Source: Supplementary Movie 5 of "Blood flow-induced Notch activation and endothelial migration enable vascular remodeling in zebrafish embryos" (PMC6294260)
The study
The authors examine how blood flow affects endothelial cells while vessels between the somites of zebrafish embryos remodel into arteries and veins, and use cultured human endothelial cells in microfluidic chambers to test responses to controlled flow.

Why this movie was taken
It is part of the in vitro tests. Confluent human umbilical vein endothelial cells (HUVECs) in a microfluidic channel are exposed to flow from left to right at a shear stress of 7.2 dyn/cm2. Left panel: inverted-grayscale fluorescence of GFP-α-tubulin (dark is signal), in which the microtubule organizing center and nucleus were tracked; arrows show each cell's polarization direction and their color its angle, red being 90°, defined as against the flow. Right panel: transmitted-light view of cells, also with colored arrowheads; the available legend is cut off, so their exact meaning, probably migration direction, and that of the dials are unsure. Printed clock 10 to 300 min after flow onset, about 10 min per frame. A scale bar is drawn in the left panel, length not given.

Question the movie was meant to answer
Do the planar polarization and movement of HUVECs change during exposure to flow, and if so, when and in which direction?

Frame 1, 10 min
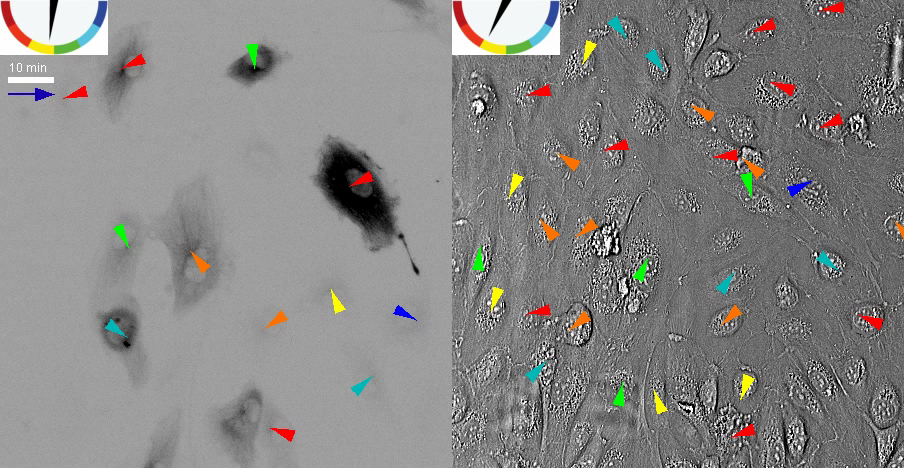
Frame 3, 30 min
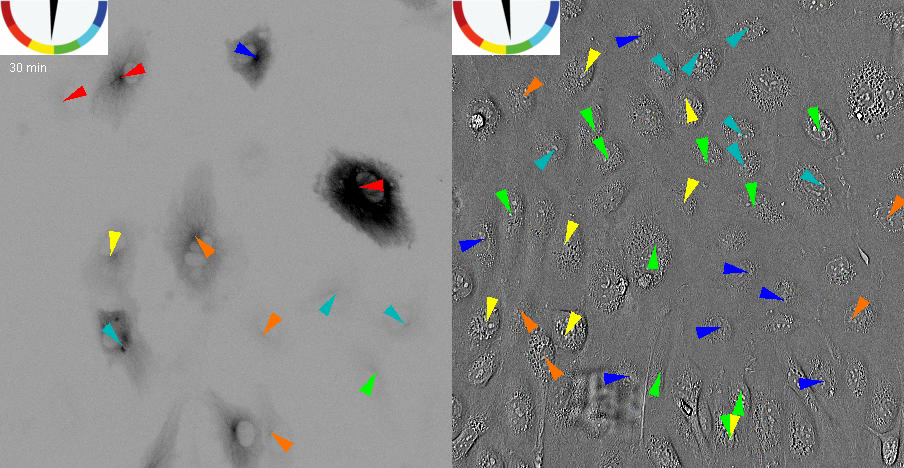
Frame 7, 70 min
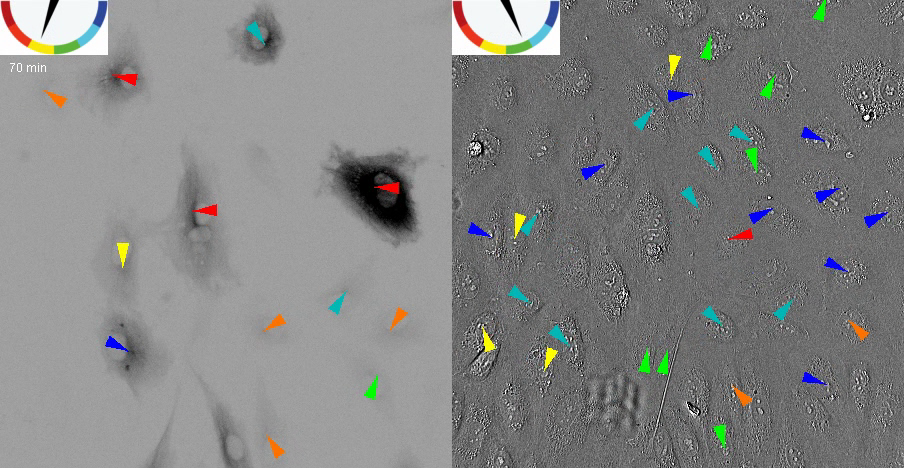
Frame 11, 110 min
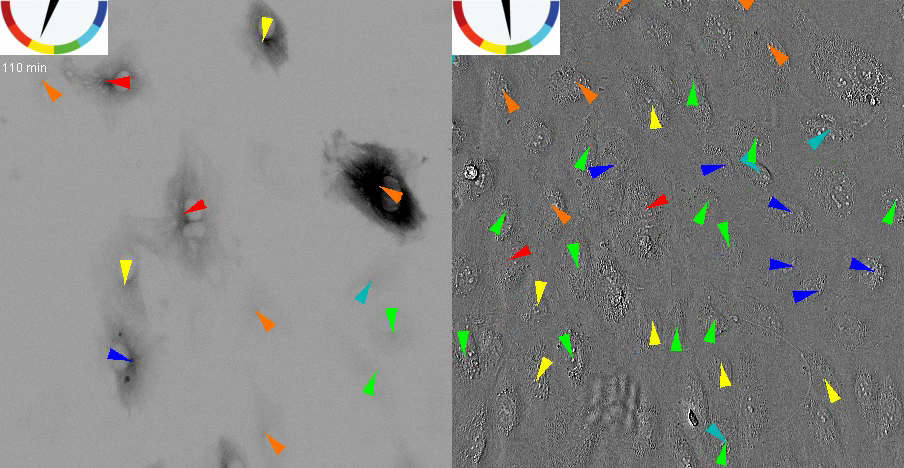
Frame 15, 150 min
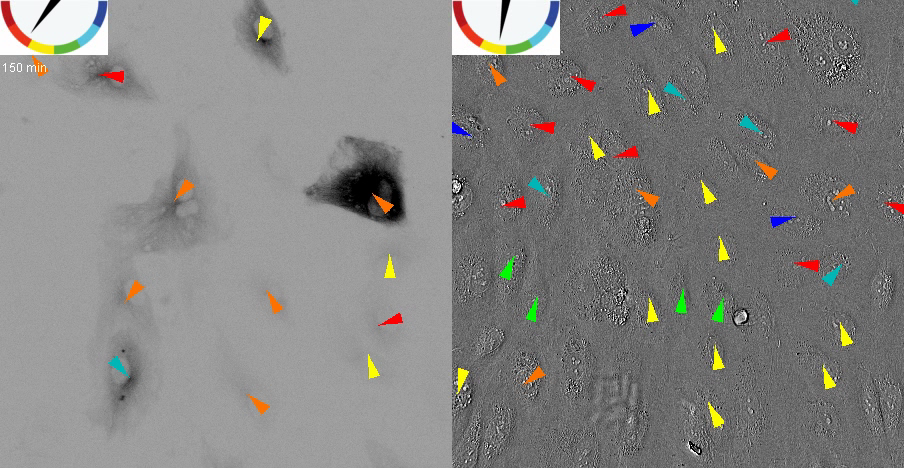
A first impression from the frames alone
Two adjacent cells stream across the flow as a pair, about as far as the strong cell travels upstream. Seen: by eye from arrow and cell positions, both cells move the same way across the flow by roughly a quarter of the field height. They are fastest at about 150-270 min and nearly stop together after 270 min. Tracked cells on the downstream side do not share this displacement, so it is not stage drift. Inference: a crosswise cohort or slip line exists in the sheet. A readout scored only along the flow makes such motion look like no response. The notes called the lower cell resistant, but it may be one of the most persistent migrators.

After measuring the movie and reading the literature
Two neighboring vessel cells move sideways together
In one sheet of vessel-lining cells under flow, two adjacent cells out of ten tracked throughout moved in single file sideways across the flow for about 75-90 micrometres, while two other cells about 90-130 micrometres away moved the opposite way; whether the cells coordinate this or it is partly chance is not settled.

What could not be tested comes first: there is no static channel, no second movie at this shear and no wall or junction signal. The cell-level test for a slip line failed in the region concerned.

When flow starts over a confluent HUVEC sheet, cells on average turn and crawl upstream. Here 2 of 10 fully tracked cells, adjacent to each other, instead moved in file across the flow. Their shifts are 139 and 131 px raw, 125 and 115 px after subtracting a fixed spot, or 75-91 µm. The strong cell moved 98-102 px upstream. The two have the straightest paths of the ten and the best-aligned velocities of 45 pairs (0.88-0.90). They are fastest at 150-270 min. The faint cell then stops; the lower one is at the field edge.

The first reader noted that downstream cells do not share the shift. In fact 2 of 10 move clearly the other way, 88-132 µm off, by 92-114 px. Transmitted-light texture, including unlabelled cells, shows the same reversal at y about 200-290 but not in the bottom rows. Its crosswise motion is coherent along lanes (0.40, p=0.002) but not between windows side by side along the flow (-0.03).

Is the pair coordinated? Random rotation of tracks gives such an aligned nearby pair in 2.9% of trials. Against this, the two closer pairs are less aligned, the shared fluctuations are matched by 3 of 28 time shifts, fragmentary tracks give p=0.18 for neighbor correlation, and a scan for a slip line gives p=0.14, or 0.60 without GFP cells, though 0.02 over the whole field. I hold ordinary local collective streaming at about 65% and chance at about 25%. Contact-mediated coordination is inferred, not shown. A pre-existing crosswise cell axis could set the direction, but round areas show the same bias, so optics may explain it.

The paper's angles score crosswise motion near zero, so Fig. 3c cannot show it; text, supplement text and the full review file do not report it. Movie 6 gives no clear lanes in a weak test. The nearest paper, PMC9120158, already reports antiparallel HUVEC streams, including under flow, along the flow axis at 24 h, with swirling on flat controls. What is left as new is the crosswise direction and early timing, in four cells of one field. The finding is real but ordinary. Nuclear tracking of large fields before and after flow onset, with static channels, would decide more.

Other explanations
1. Chance: two independently persistent cells heading the same way, about 25%. For: pair picked after viewing, closer pairs less aligned, shared fluctuations not significant. Against: rotation test 2.9%, constant spacing, opposite cells nearby.
2. Streams along a crosswise cell axis present before flow, about 20% as an added cause. For: texture axis about 90 degrees from frame 1, coherence about 0.4; right-panel motion in frames 11-19 is larger across than along flow (rms 5.4 vs 3.3 px/frame). Against: round granular areas show the same axis, so optics may produce it; the right-panel difference is smaller later (4.7 vs 4.1).
3. Stage or image drift, under 2% for the whole effect; explains about 15 px. Others move oppositely.
4. Arrow-placement artefact, under 3%: tubulin cell bodies move with the arrows.
5. Channel-wall or shear-gradient effect: untestable here.
6. One cell pushing or leading the other: untestable without junction or force images.

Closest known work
Nearest: PMC9120158 (opened). HUVEC sheets form antiparallel streams 100-150 µm wide on grooves; on a flat surface under 2 Pa (20 dyn/cm2) for 24 h, antiparallel streams run along the flow axis; flat controls show swirling and local coordinated domains. Same: confluent HUVECs, opposite neighboring motion, one case under flow. Left as new: only that the motion here is across the flow, within 5 h, at 7.2 dyn/cm2, in four cells of one field.
PMC13731646 (opened): microvascular cells under shear gradients migrate upstream with doubled correlation length; no crosswise pair in the passages read.
PMC9165505 (opened): HUVEC sheets align along flow at 1.4 Pa and across it at 8 Pa with upstream polarity; about shape and far higher shear.
PMC8475594 (opened): calls parallel and swirling motion in confluent cells known.
PMC7005002 (not opened, abstract): lymphatic cells orient across flow at high shear.
PMC7075903 (not opened, abstract): persistent motility gives swirl-like correlations in epithelial sheets.

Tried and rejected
Drift as the whole cause; arrow artefact. Repeated frames: none, differences 13.9-19.9. A dark speck moved with the dark cell, so it was not used as a fixed mark. Neighbor correlation on clipped tracks, longest 21 frames: p=0.18. Slip-line scan: p=0.14 lower field, 0.60 non-GFP. Along-flow texture correlation vanished with non-overlapping windows; upper-left values of -10 to -14 are the legend mask and were dropped. Shared fluctuations: 3 of 28 shifts as high. Crosswise cell alignment: not accepted, optics not excluded. Movie 6: no clear lanes, but the map is weak; crosswise velocity correlations there reach 0.39 at one 40-px step, across flow, even at 0.23 dyn/cm2. It does find upstream motion at 14.5 (-0.8 to -1.0 px/frame) and none at 0.23. Literature searches for older work on endothelial sheet motion did not return the papers sought.

